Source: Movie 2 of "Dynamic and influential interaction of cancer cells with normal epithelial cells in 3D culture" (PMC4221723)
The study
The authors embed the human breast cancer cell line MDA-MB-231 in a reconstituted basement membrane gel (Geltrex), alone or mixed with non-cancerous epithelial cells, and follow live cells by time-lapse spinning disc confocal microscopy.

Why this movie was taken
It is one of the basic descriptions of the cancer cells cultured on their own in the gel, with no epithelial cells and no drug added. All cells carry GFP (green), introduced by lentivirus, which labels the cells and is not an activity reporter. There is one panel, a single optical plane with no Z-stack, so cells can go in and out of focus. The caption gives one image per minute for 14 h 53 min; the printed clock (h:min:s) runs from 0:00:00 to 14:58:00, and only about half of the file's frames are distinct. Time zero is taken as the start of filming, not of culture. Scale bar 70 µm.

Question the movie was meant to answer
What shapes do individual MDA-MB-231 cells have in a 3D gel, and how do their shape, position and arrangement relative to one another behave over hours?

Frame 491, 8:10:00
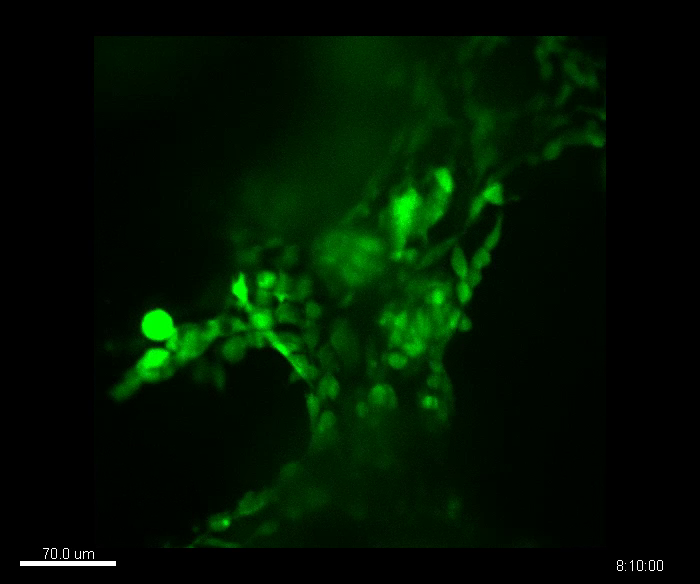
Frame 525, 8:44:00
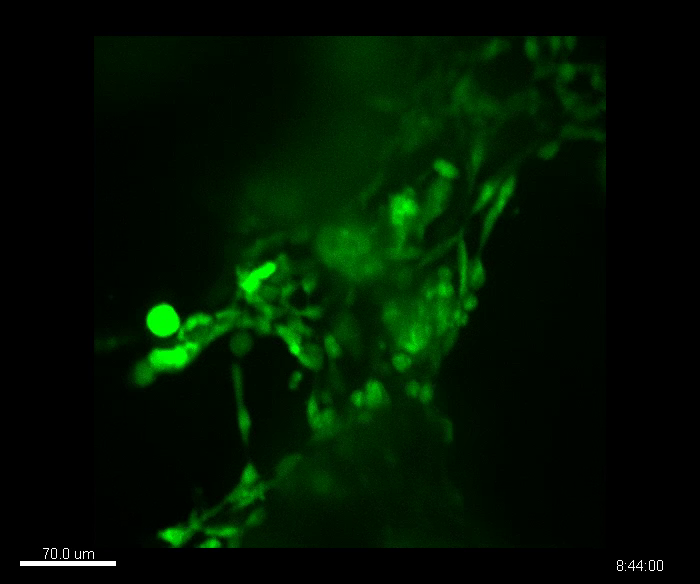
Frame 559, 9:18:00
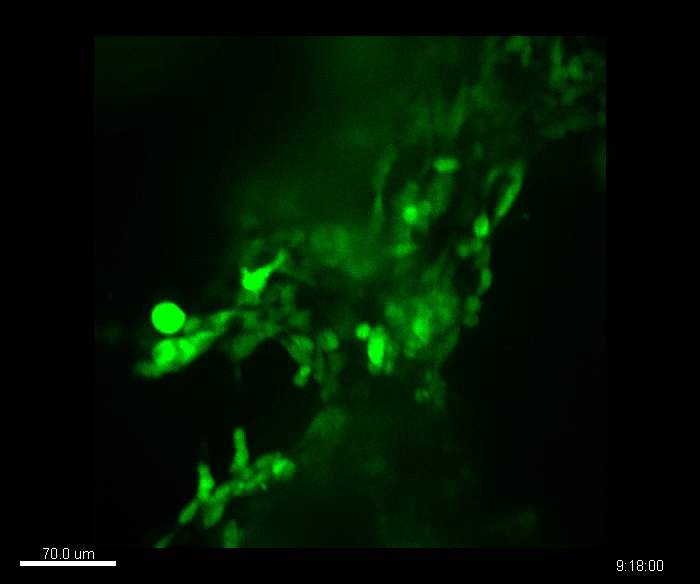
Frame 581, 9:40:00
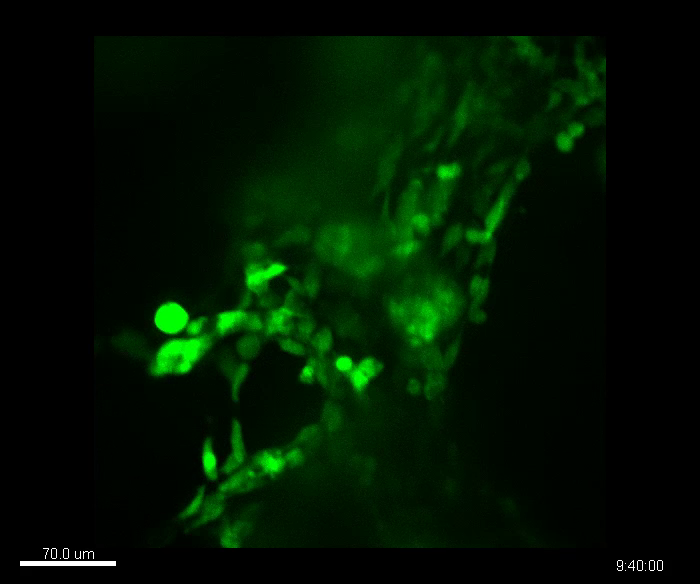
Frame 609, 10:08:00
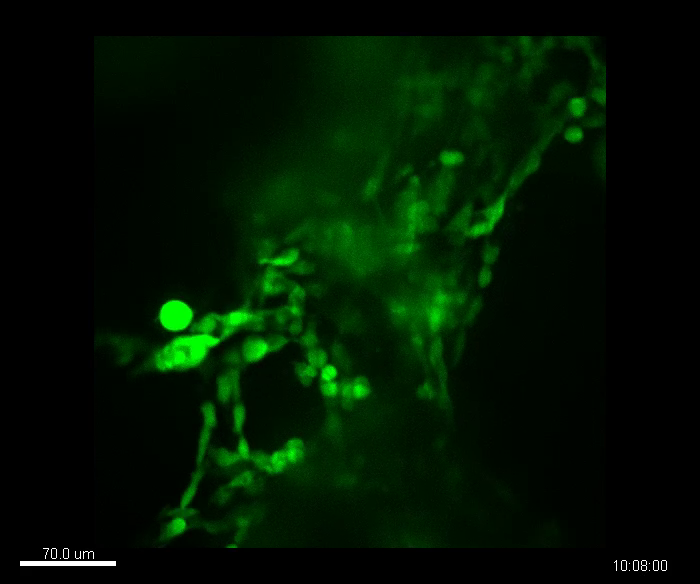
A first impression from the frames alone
A later crossing reuses the path left by the first migrating cell, suggesting a matrix track. Seen: one cell crosses the open gap at about 8:32-9:18 with a long trailing process and joins the strand. From 9:18 a tapered cell beneath the cord points into the vacated path. By 9:40-9:50 it meets an upright strand cell along nearly the same line, although the gap offers plenty of other routes. Known: migrating cells can leave aligned or cleaved matrix and deposited residue that guides followers. Inference: the first crossing laid down a short-lived physical memory of its path, and this, more than cell-to-cell sensing alone, may explain why protrusions keep returning there. The first cell also landed beside the later upright cell, so shared anchor points are an alternative.

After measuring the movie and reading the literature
Cancer cell's tail re-meets a second cell
In one event, a breast cancer cell crosses an empty gap in the gel, a second cell reaches after it within about 8 minutes of its tail letting go, and the tail turns round and meets it, so the cells re-join; what guided them is untested and a path left in the gel is not shown.

What guided the second cell cannot be tested here: the gel is invisible, there are no beads, and only one plane was filmed. What can be tested is what the cells did, in one event.

A spindle-shaped cell leaves the cord beside the bright sphere at about 8:14, drags a long tail across the gap and reaches the lower strand near 8:56. A second process then descends from the same stretch of cord in nearly the same column, and two tips meet at 9:46-9:48.

The first reader took the upright cell that it meets for a member of the strand. It is the first crosser: body and tail can be followed without a break at unsaturated gain. The tail shortens until frame 565, then turns from blunt to pointed and grows back 7-9 um, at all three thresholds tested, while the strand beside it barely moves. The path was thus never fully vacated. Its upper part was dark only for minutes: the tail let go at 537-539, and a faint process was above it by 545. Cells re-joining accounts for this without memory in the gel.

Several measurements limit that reading too. After frame 579 the tail stalls and the upper tip closes the distance. Another strand cell, 18-22 um to the left, extends upward steadily from frame 539 with no visible partner, so general protrusion or a shared pull between cord and strand remains possible. It also means that only one of two later crossings used the old line. That left strip was not wholly fresh, since a dim round cell had drifted through hours earlier.

Overlap of the two paths is not decisive. They differ by 2.8-4.9 um in the camera frame but 9-10 um, about one cell width, when registered to the sphere, which itself moves with the cord. Another drift measurement failed its control. A faint column at 545-551 most simply belongs to the new process; at 553-567 any thread is inseparable from tip glow.

The paper does not describe the event, and Figure 1D skips these times. None of four other movies, checked in sampled frames, shows another case. The nearest published result is tumour-cell coalescence in Matrigel, where opposing probe cells extend, meet end to end and are joined by others. Path memory is known from labelled trails and patterned surfaces. What is left is one small case of tumour-cell bridging in which a just-arrived cell's tail reverses.

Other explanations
(a) Matrix track or deposited trail as main guide. For: near overlap in the lab frame; labelled trails guide cells elsewhere. Against: gel not imaged; path barely vacated; the first cell still in it; about one cell width apart in the sphere frame; 1 of 2 later crossings elsewhere. About 8%; a contribution is not excluded.
(b) Thin retraction fibre or out-of-plane thread as guide. For: faint column at 545-551. Against: dark at 541-543; at 553-567 contrast 0.7-2.2 is within the 0.3-2.0 range ahead of a free tip, bar the last tenths. About 10%.
(c) General protrusion or a shared cord-to-strand pull, with no response to the tail. For: three processes, all roughly upright, including the left one; the same cord region supplies both cells. Against: timing and sharpening of the tail reversal. About 20%.
(d) Chance: about 100 px of free cord edge gives roughly 14% for landing within 6.8 px at random (rough estimate). About 7%.
(e) Drift, focus or display artefact making the event: rejected.

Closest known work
Nearest: PMC4366230 (opened): tumorigenic cells in 3D Matrigel; opposing 'probe' cells touch by filopodia, send directed extensions, meet end to end, form a cable, others join, it contracts. Same: two-sided growth, end-to-end meeting, others joining. Differs: the examples read are other lines over hours. Left as new: one partner had itself just crossed and its trailing tail reversed, within minutes, in 1 event.
PMC6590889 (opened): MDA-MB-231 aggregation and coalescence in Matrigel; no path reuse in passages read.
PMC10431708 (opened): MDA-MB-231 follow labelled fibroblast tracks; depositing cell differs, mostly 2D.
PMC7190671 (opened): HT1080 follow labelled exosome trails in 2D and 3D collagen.
PMC8257581 (opened): epithelial cells respond to their own footprints on patterned surfaces.
PMC4221723 (source, opened).

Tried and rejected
Continuous faint thread at 553-567: not separable from tip glow. Gel drift by blurred phase correlation: failed its known-shift control, discarded. Sphere registration: done, but the sphere is carried with the cord, so it is only one bound. Tail reversal as a threshold or glow effect, or as the whole strand rising: tested and rejected. Tail belonging to another strand cell: checked at unsaturated gain, body continuous. Random-route statistics: meaningless with one repeat. Microtrack searches gave no closer match.

